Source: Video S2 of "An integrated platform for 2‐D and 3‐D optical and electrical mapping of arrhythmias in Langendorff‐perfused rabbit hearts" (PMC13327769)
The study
The authors built a setup that images isolated, perfused New Zealand White rabbit hearts with three high-speed cameras 120° apart while recording electrically from electrode arrays on the heart and on a surrounding tank. Hearts are loaded with the voltage-sensitive dye Di-4-ANBDQPQ; blebbistatin suppresses contraction.

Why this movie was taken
It shows the optical signal over time during ventricular fibrillation (VF). Top row: raw camera images, left to right per the caption: left atrium and left ventricle; right atrium and right ventricle; anterior view of both ventricles. The overlay is normalised optical signal (transparent = 0, green = 1); the pale white-lilac tones are not explained. Middle row: atrial traces, left blank because they were not analysed. Bottom row: ventricular signal (0 to 1) from one selected site per view; the red dot marks the current time. Recorded at 500 frames/s; the printed clock runs from 2 to 3994 ms, about 8 ms per distinct movie frame. No scale bar.

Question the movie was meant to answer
How does the ventricular optical signal change in space and time during VF in each view?

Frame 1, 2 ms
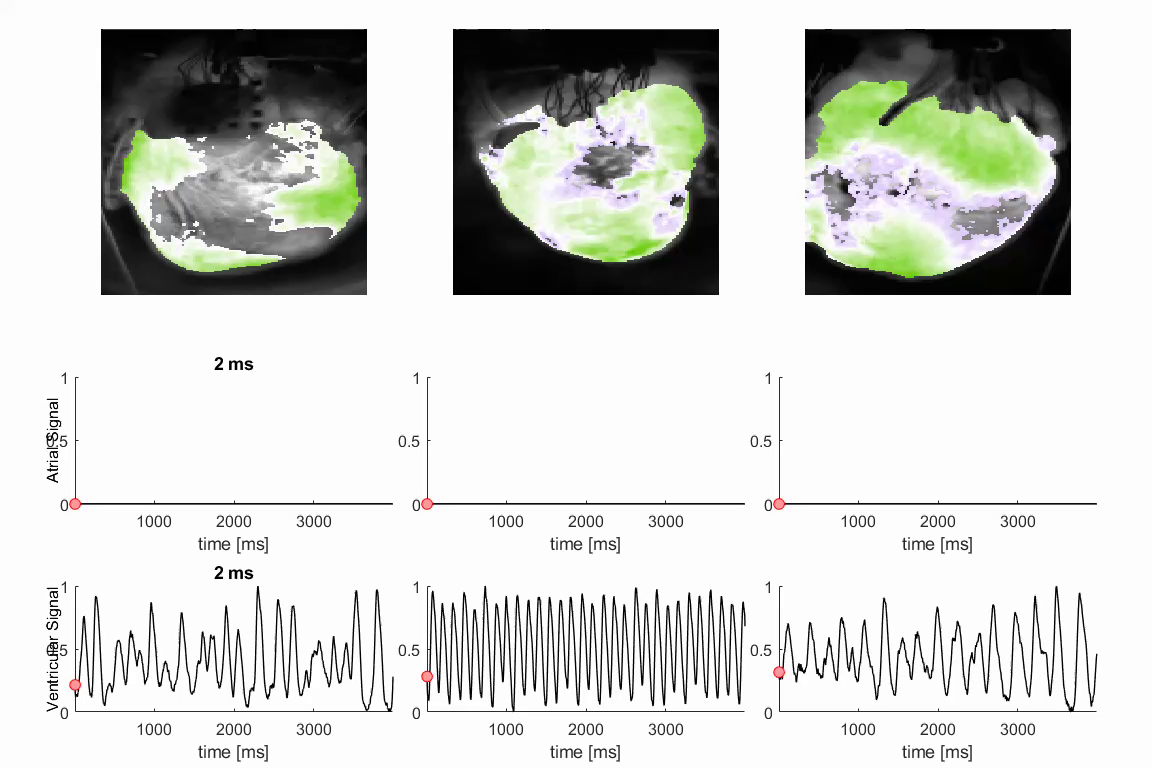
The ventricles are already fibrillating: the myocardium is electrically out of step with itself, with no single activation front crossing the heart. In each view, tissue with high signal sits beside tissue near zero. In the left ventricular view, active patches at both lateral margins and toward the apex flank a quiet centre. The right ventricular surface surrounds a small quiet island, and anteriorly the basal and apical regions are separated by a band of lower signal.

Normally the His-Purkinje network excites the ventricles almost together. Sodium channels open, gap junctions pass the depolarisation between myocytes, and refractoriness stops re-entry until the next beat. Here Di-4-ANBDQPQ in the membranes reports voltage, with higher normalised signal presumably meaning more depolarised, while blebbistatin blocks myosin so that electrical activity proceeds with little motion.

The full traces, already plotted, show that the organisation is uneven. The right ventricular site cycles regularly, about 7.5 times per second, whereas the left and anterior sites peak less often and vary in amplitude and timing. That could reflect a stable local driver beside muscle that cannot follow every wave, or broken and colliding wavelets, but one frame cannot show propagation or re-entry. The movie will test how these patches move; the atria were not analysed.

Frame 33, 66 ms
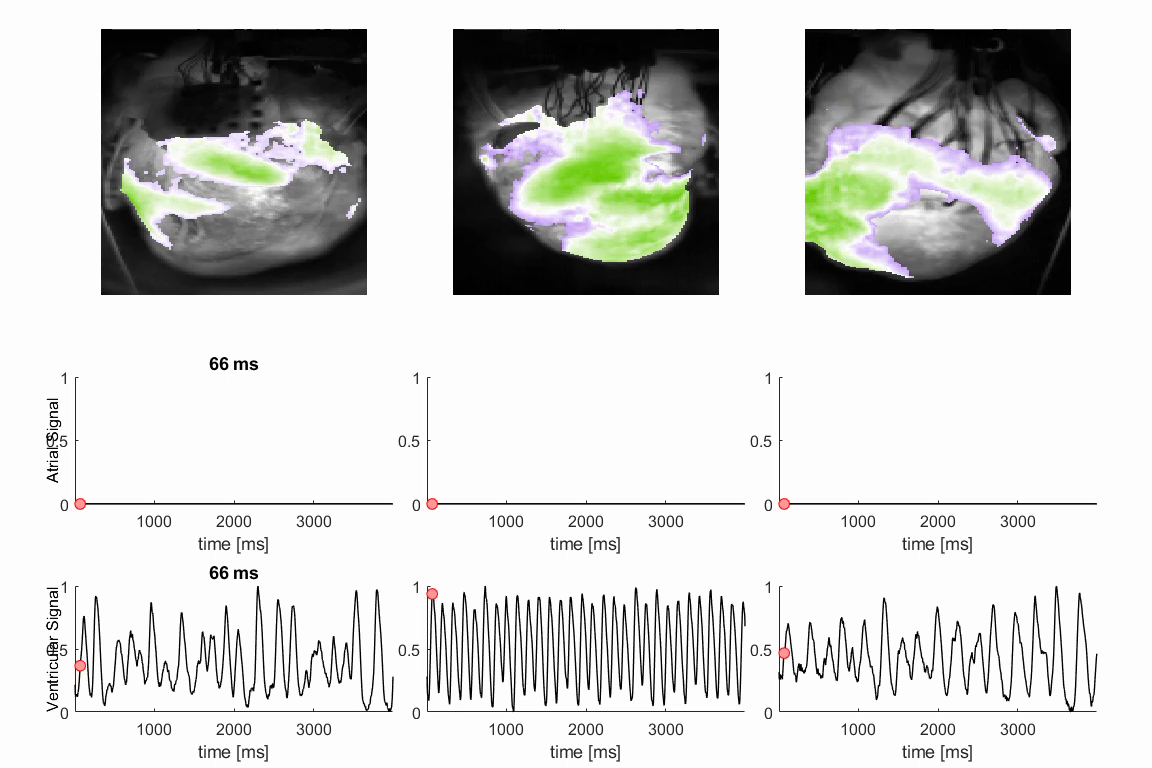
Excitation is moving into tissue that had time to recover. The right ventricular surface first loses signal, most clearly toward the base, while its apex stays depolarised. A tongue of activity at the lateral margin that adjoins the anterior view, already present at the start, lengthens into the formerly quiet centre from about 26 ms, and the selected site climbs from about 0.1 to 0.95 in 40 ms. This fits sodium channels recovering from inactivation, so that current through gap junctions can re-excite the myocytes.

In the left ventricle the lateral and apical patches shrink. Then, between 42 and 58 ms, an elongated patch appears in the quiet centre, linked to the fading patch at the anterior-facing margin only by a faint band. That could be a wave surfacing from deeper muscle, or excitation creeping along fibres from that margin; a focal source is also possible. Its elongated shape probably reflects faster conduction along fibres.

Anteriorly, the base repolarises while new activity enters from the right ventricular side and joins the remaining band, curving around recovered apical muscle. This geometry would permit re-entry, but no complete circuit is visible yet.

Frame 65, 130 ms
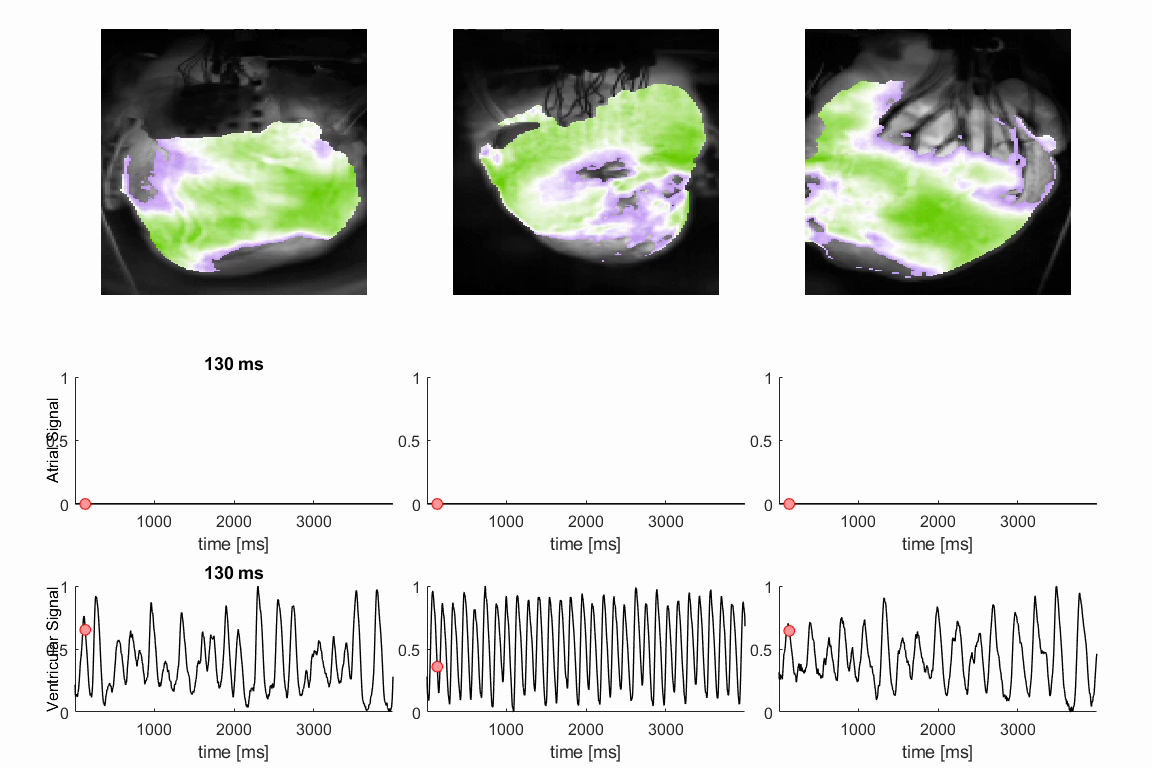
The right ventricle carries its wave from the centre to the base, and from there excitation turns back toward the margin where the wave came in. The basal myocardium is active by about 90-98 ms, while the apex and then the centre repolarise. The selected site falls from about 0.97 at 74 ms to 0.36, probably as potassium currents outweigh declining calcium current. The base stays depolarised longest, most strongly beside the anterior-facing margin. Activity moves down that margin after about 100 ms, and by 130 ms a new spot is forming below it, where recovered muscle is excitable again.

The left ventricle does something different: its separate patches grow and fuse, depolarising almost the whole surface except an apical rim, while the base at one lateral margin has already recovered. Fronts that meet should extinguish each other, because each runs into the other's refractory tissue. The site's slow climb, over about 50 ms, probably reflects slowed conduction plus signal averaged through the wall's depth.

Anteriorly, the band advances into the recovered apical muscle and nearly fills it. This weakens my earlier re-entry suggestion for that surface: the muscle was excitable tissue awaiting activation, not a lasting core.

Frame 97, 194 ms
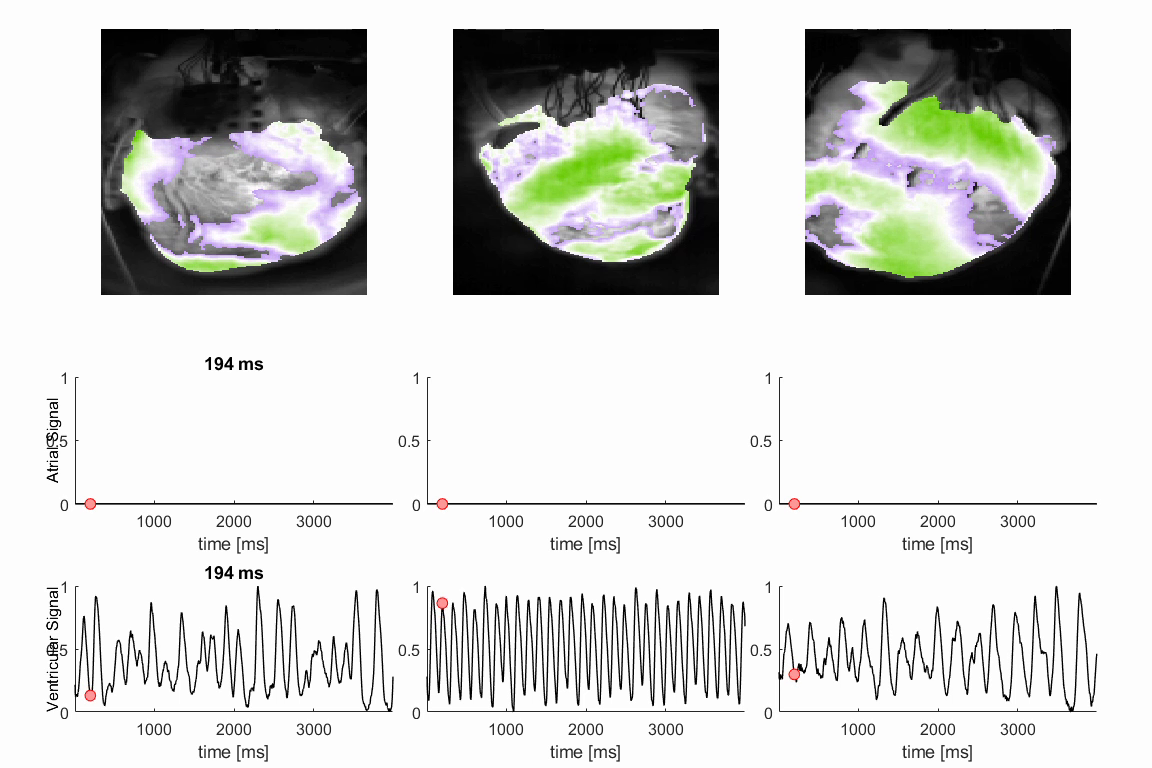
The right ventricle begins its next cycle by the same door as the last one: a wave enters the recovered centre from the margin adjoining the anterior view. A tongue stands out there at 138 ms, directly below basal muscle that is still depolarised, then crosses the centre as an elongated band by 194 ms. Its shape probably reflects faster conduction along fibres. Basal activity has moved down that margin into the tongue without a break, so the old wave has probably re-entered muscle whose sodium channels had recovered, although one cycle cannot exclude a focal source beside it. The selected site peaks again about 120 ms after its last peak.

The left ventricle repolarises from its early-recovered lateral margin across the centre, and its site falls to about 0.14. That same margin is then re-excited, as is the spared apical rim.

Anteriorly, a wave sweeps the base toward the left ventricle while the apex stays depolarised and the muscle between them recovers. It may continue into the left ventricular margin.

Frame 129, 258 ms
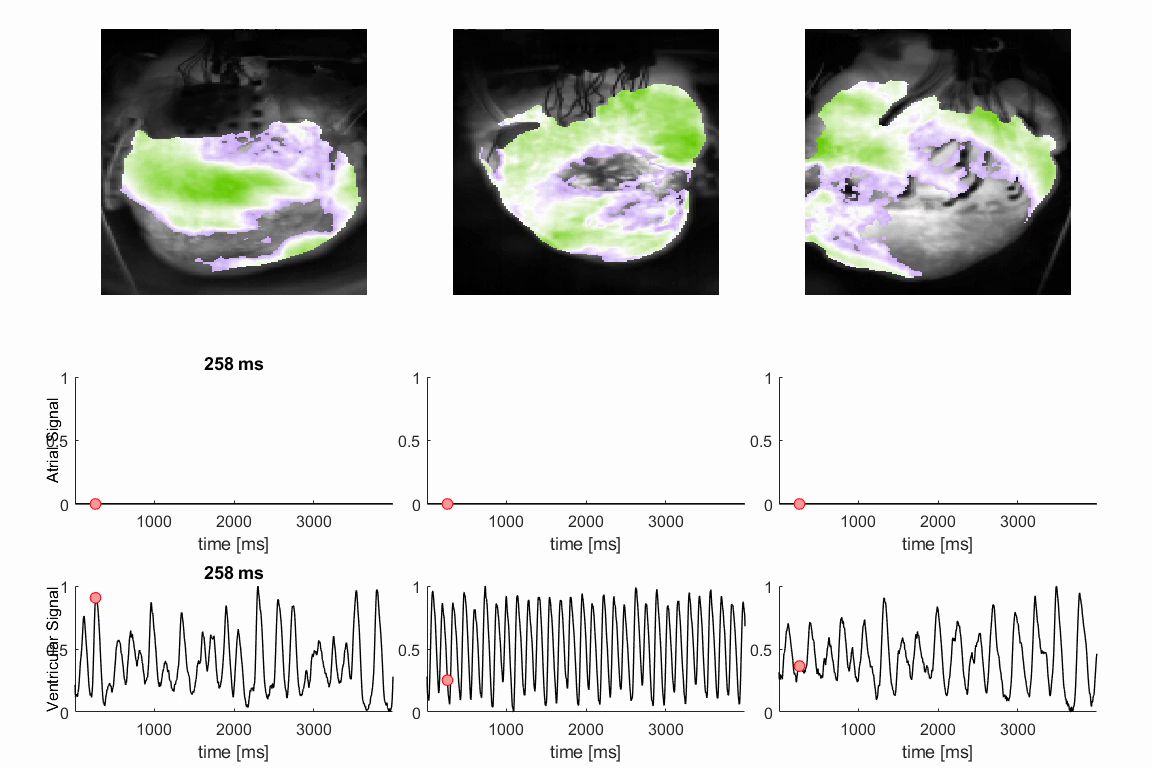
The left ventricle is now activated from one lateral margin, unlike the previous cycle, when separate patches fused. The re-excited margin barely expands until about 218 ms, then a broad front crosses the recovered centre and the selected site climbs from about 0.18 to 0.91 in 40 ms. Anteriorly, basal activity stays against the left ventricular edge, supporting my suggestion that one wave continues between these views, although the join is unseen. Left ventricular apical muscle mostly repolarises.

The right ventricular wave spreads from the centre to the base by about 218 ms. The centre then recovers from the lateral margin inward, following the order of its activation, while the base stays depolarised and the apex partly so.

Anteriorly, apical muscle recovers from the left ventricular side as excitation reaches the right ventricular base. The selected site stays between about 0.24 and 0.37, perhaps because it lies at a wave edge or averages out-of-phase layers; the conduction is not necessarily blocked there.

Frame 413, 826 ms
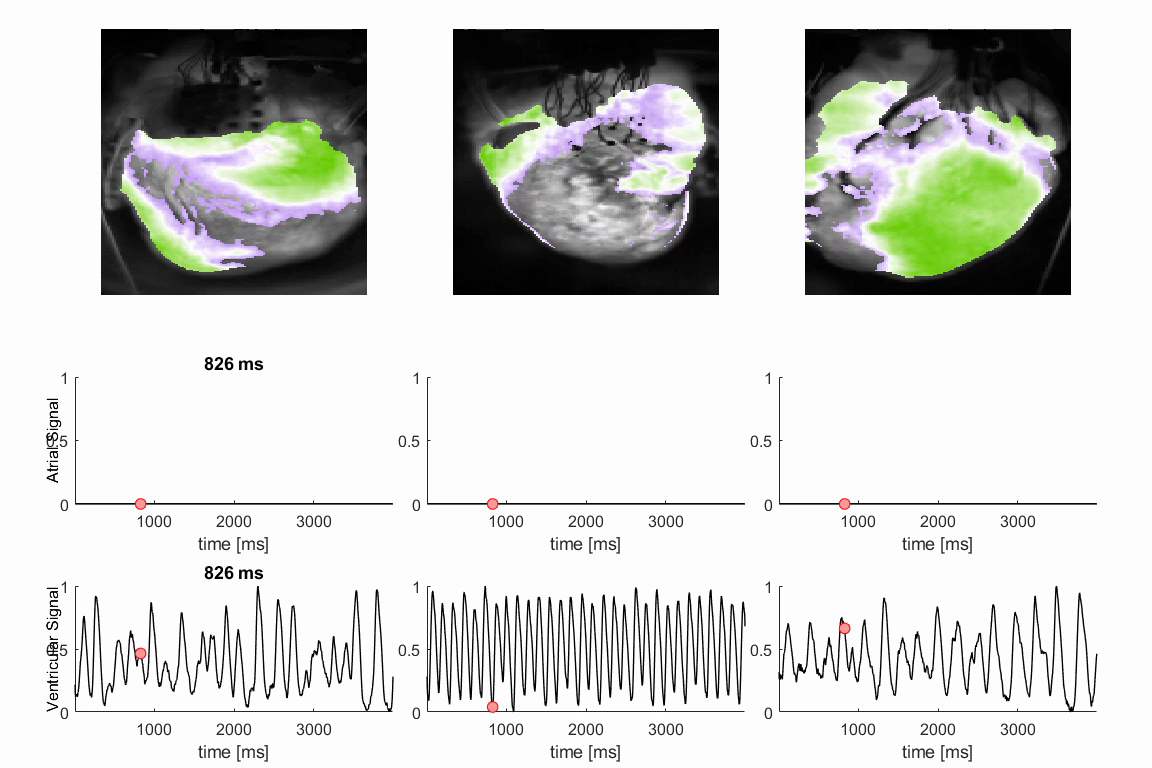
The right ventricle has settled into a repeating circuit, while the muscle around it does not follow every wave. Four waves in a row enter from the margin adjoining the anterior view, cross the centre and reach the base, about 133 ms apart, and a fifth is entering at 826 ms. Each time, basal activity runs down that margin and becomes the next tongue, so excitation can be followed all the way round a small area beside the margin. This favours anchored re-entry over a focal source. The right ventricular apex stays recovered during the wave that appears near 570 ms but is excited during the next, near 698 ms.

Anteriorly, the first of these two waves meets apical muscle that is still depolarised and fades beside it around 666 ms, while activity persists toward the base. Once the apex recovers, the next wave spreads through it and fills most of the surface by 826 ms. Refractory block probably explains the skipped beat, and intermittent block could explain why this site peaks less often than the right ventricular one.

In the left ventricle, activity shifts from one lateral margin through the apex to the other, then back across the base by 730 ms. That resembles a re-entrant turn, but the far, right ventricular-side margin lights up on its own near 602 ms, before the apical activity reaches it, so separate waves are likelier. From about 460 ms the site swings only between about 0.2 and 0.65, probably reflecting out-of-phase tissue.

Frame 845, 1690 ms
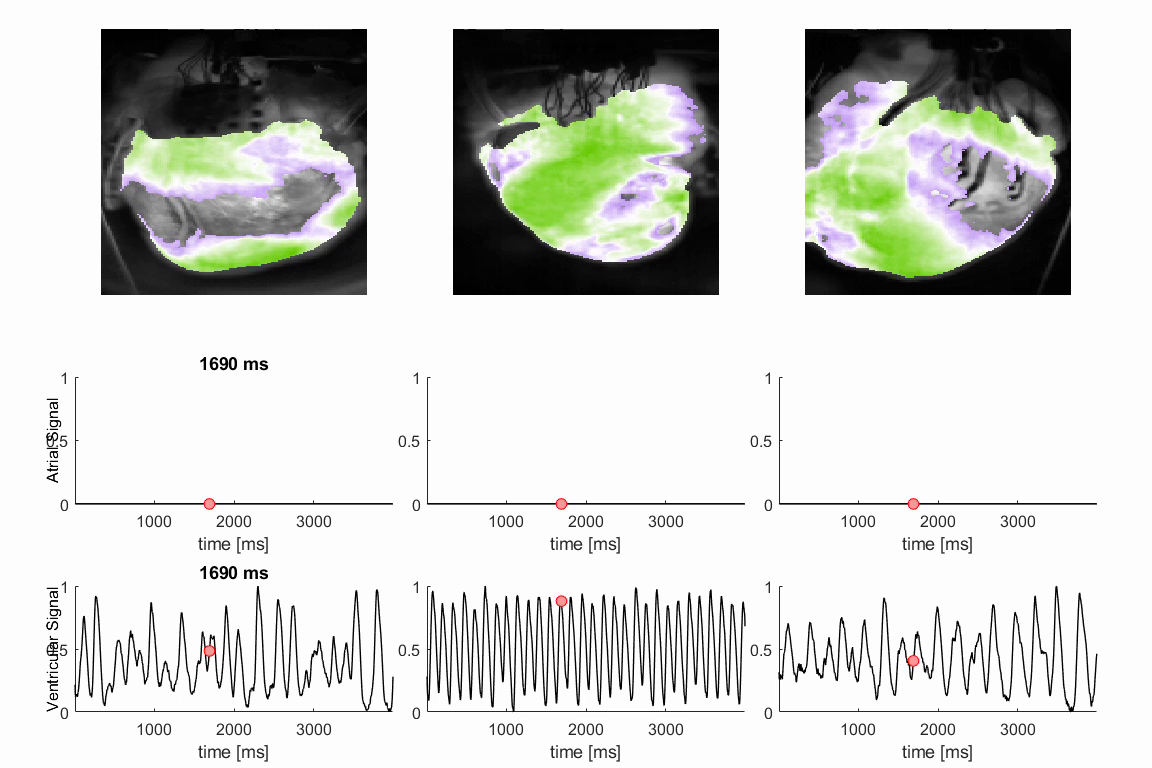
The right ventricle is still being driven round the same path, about 860 ms on, so its source is stable. Seven more waves have crossed the selected site, averaging 134 ms apart. At about 1498 and 1626 ms a tongue stands at the same margin; each crosses the centre, then the base. The basal muscle beside that margin stays depolarised as the next tongue emerges below it, and activity passes from one to the other without a gap. That return limb again favours re-entry near the edge over a focal source.

The neighbouring muscle remains less regular. Anteriorly, a wave starts at the base around 1434 ms, descends as a band and occupies the apex by 1626 ms, while fresh activity reaches the base behind it.

The left ventricle is largely recovered until about 1500 ms, when a band extends along its base from the anterior-facing margin. From about 1530 ms both margins are invaded, and the waves merge across its mid and apical muscle by 1594 ms. The anterior band reaches the left ventricular edge as one of these waves grows, so it probably supplies it. The left ventricular base recovers first and is re-excited by 1690 ms while the apex is still depolarised.

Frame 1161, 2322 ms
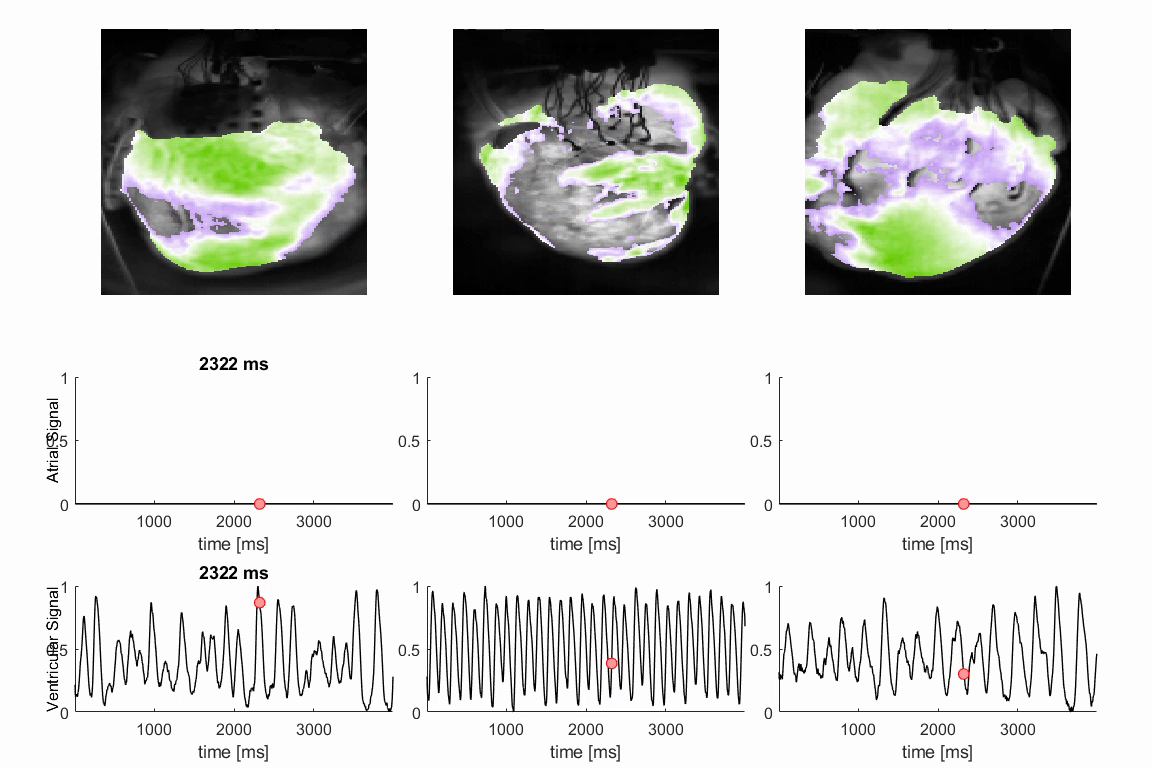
The right ventricle still runs the same cycle some 600 ms on, which points to an anchored re-entrant wave. Around 2162 and 2290 ms, activity reaching the base curves down the lateral margin and a new tongue emerges beneath it. Activation along that margin gets steadily later from base to tongue, so the surface path closes on itself. Samples 128 ms apart (2066, 2194, 2322 ms) catch the site progressively earlier in its upstroke, as expected for a cycle near 134 ms. The apex is active at 2162 but largely recovered at 2290 ms, again probably skipping beats through refractoriness.

Anteriorly, a basal band starting around 2098 ms descends, is joined by activity from the right ventricular side near 2218 ms, and takes about 190 ms in all to fill the apex. As the band reaches the left ventricular side, the adjoining left ventricular margin activates.

The left ventricle had almost fully recovered by 2162 ms, so waves from both margins merge across it by 2290 ms and its site jumps from 0.23 to 0.9. This large swing supports out-of-phase tissue as the cause of its smaller ones; fibrillation continues.

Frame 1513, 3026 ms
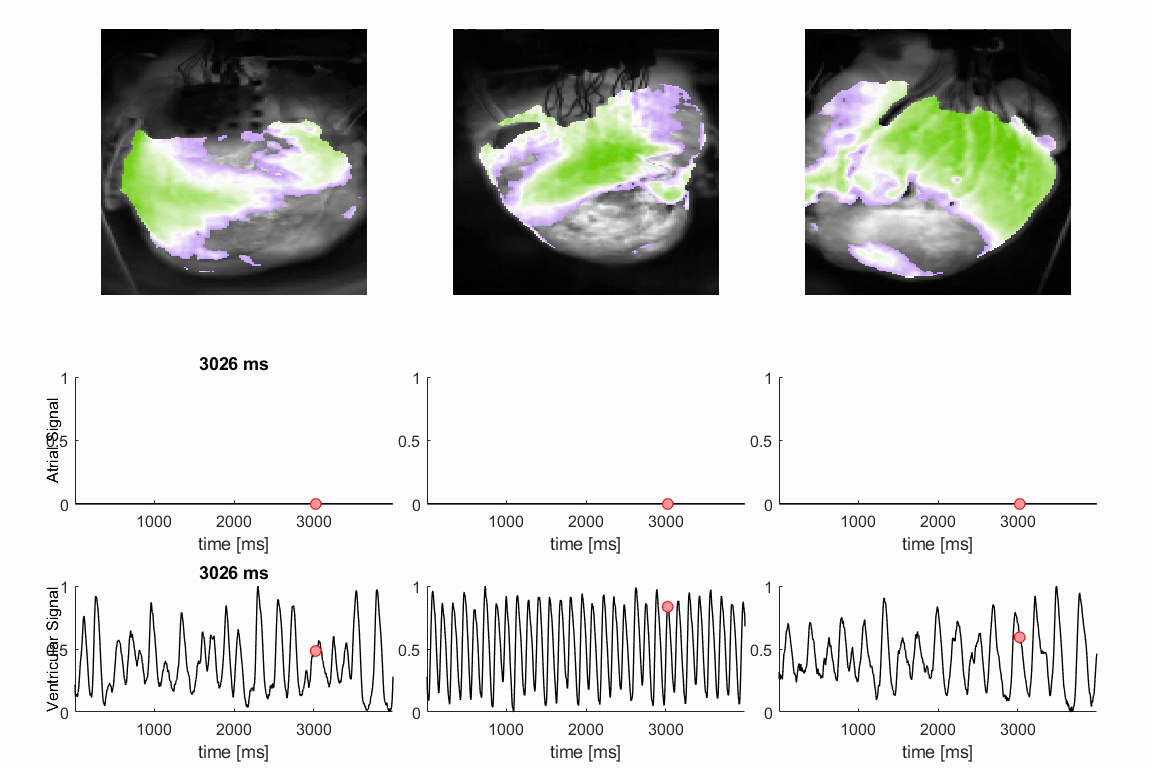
The right ventricle still repeats its cycle about 700 ms later, five turns on at about 135 ms each, strengthening the anchored re-entry reading. At 2834 ms basal activity runs down the lateral margin into the next tongue; the base then recovers as that tongue fills the centre. The next tongue appears by 2962 ms, and the apex, partly excited on the first wave, stays recovered on the second, again consistent with refractory block.

The anterior muscle is now excited from a different direction. Activity entering from the left ventricular margin by 2866 ms joins activity from the right ventricular side, climbs to the right ventricular base, crosses to the left and reaches down the left margin by 3026 ms. This almost closes a loop in about 160 ms, which could be a second re-entrant path. Because the right ventricular circuit excites that base on every turn anyway, two merging waves could mimic it.

The left ventricle, largely recovered around 2866-2962 ms, receives a limited wave from its far margin, then a broad one from the anterior side. Its site reaches only about 0.5, probably because these waves excite it at different times.

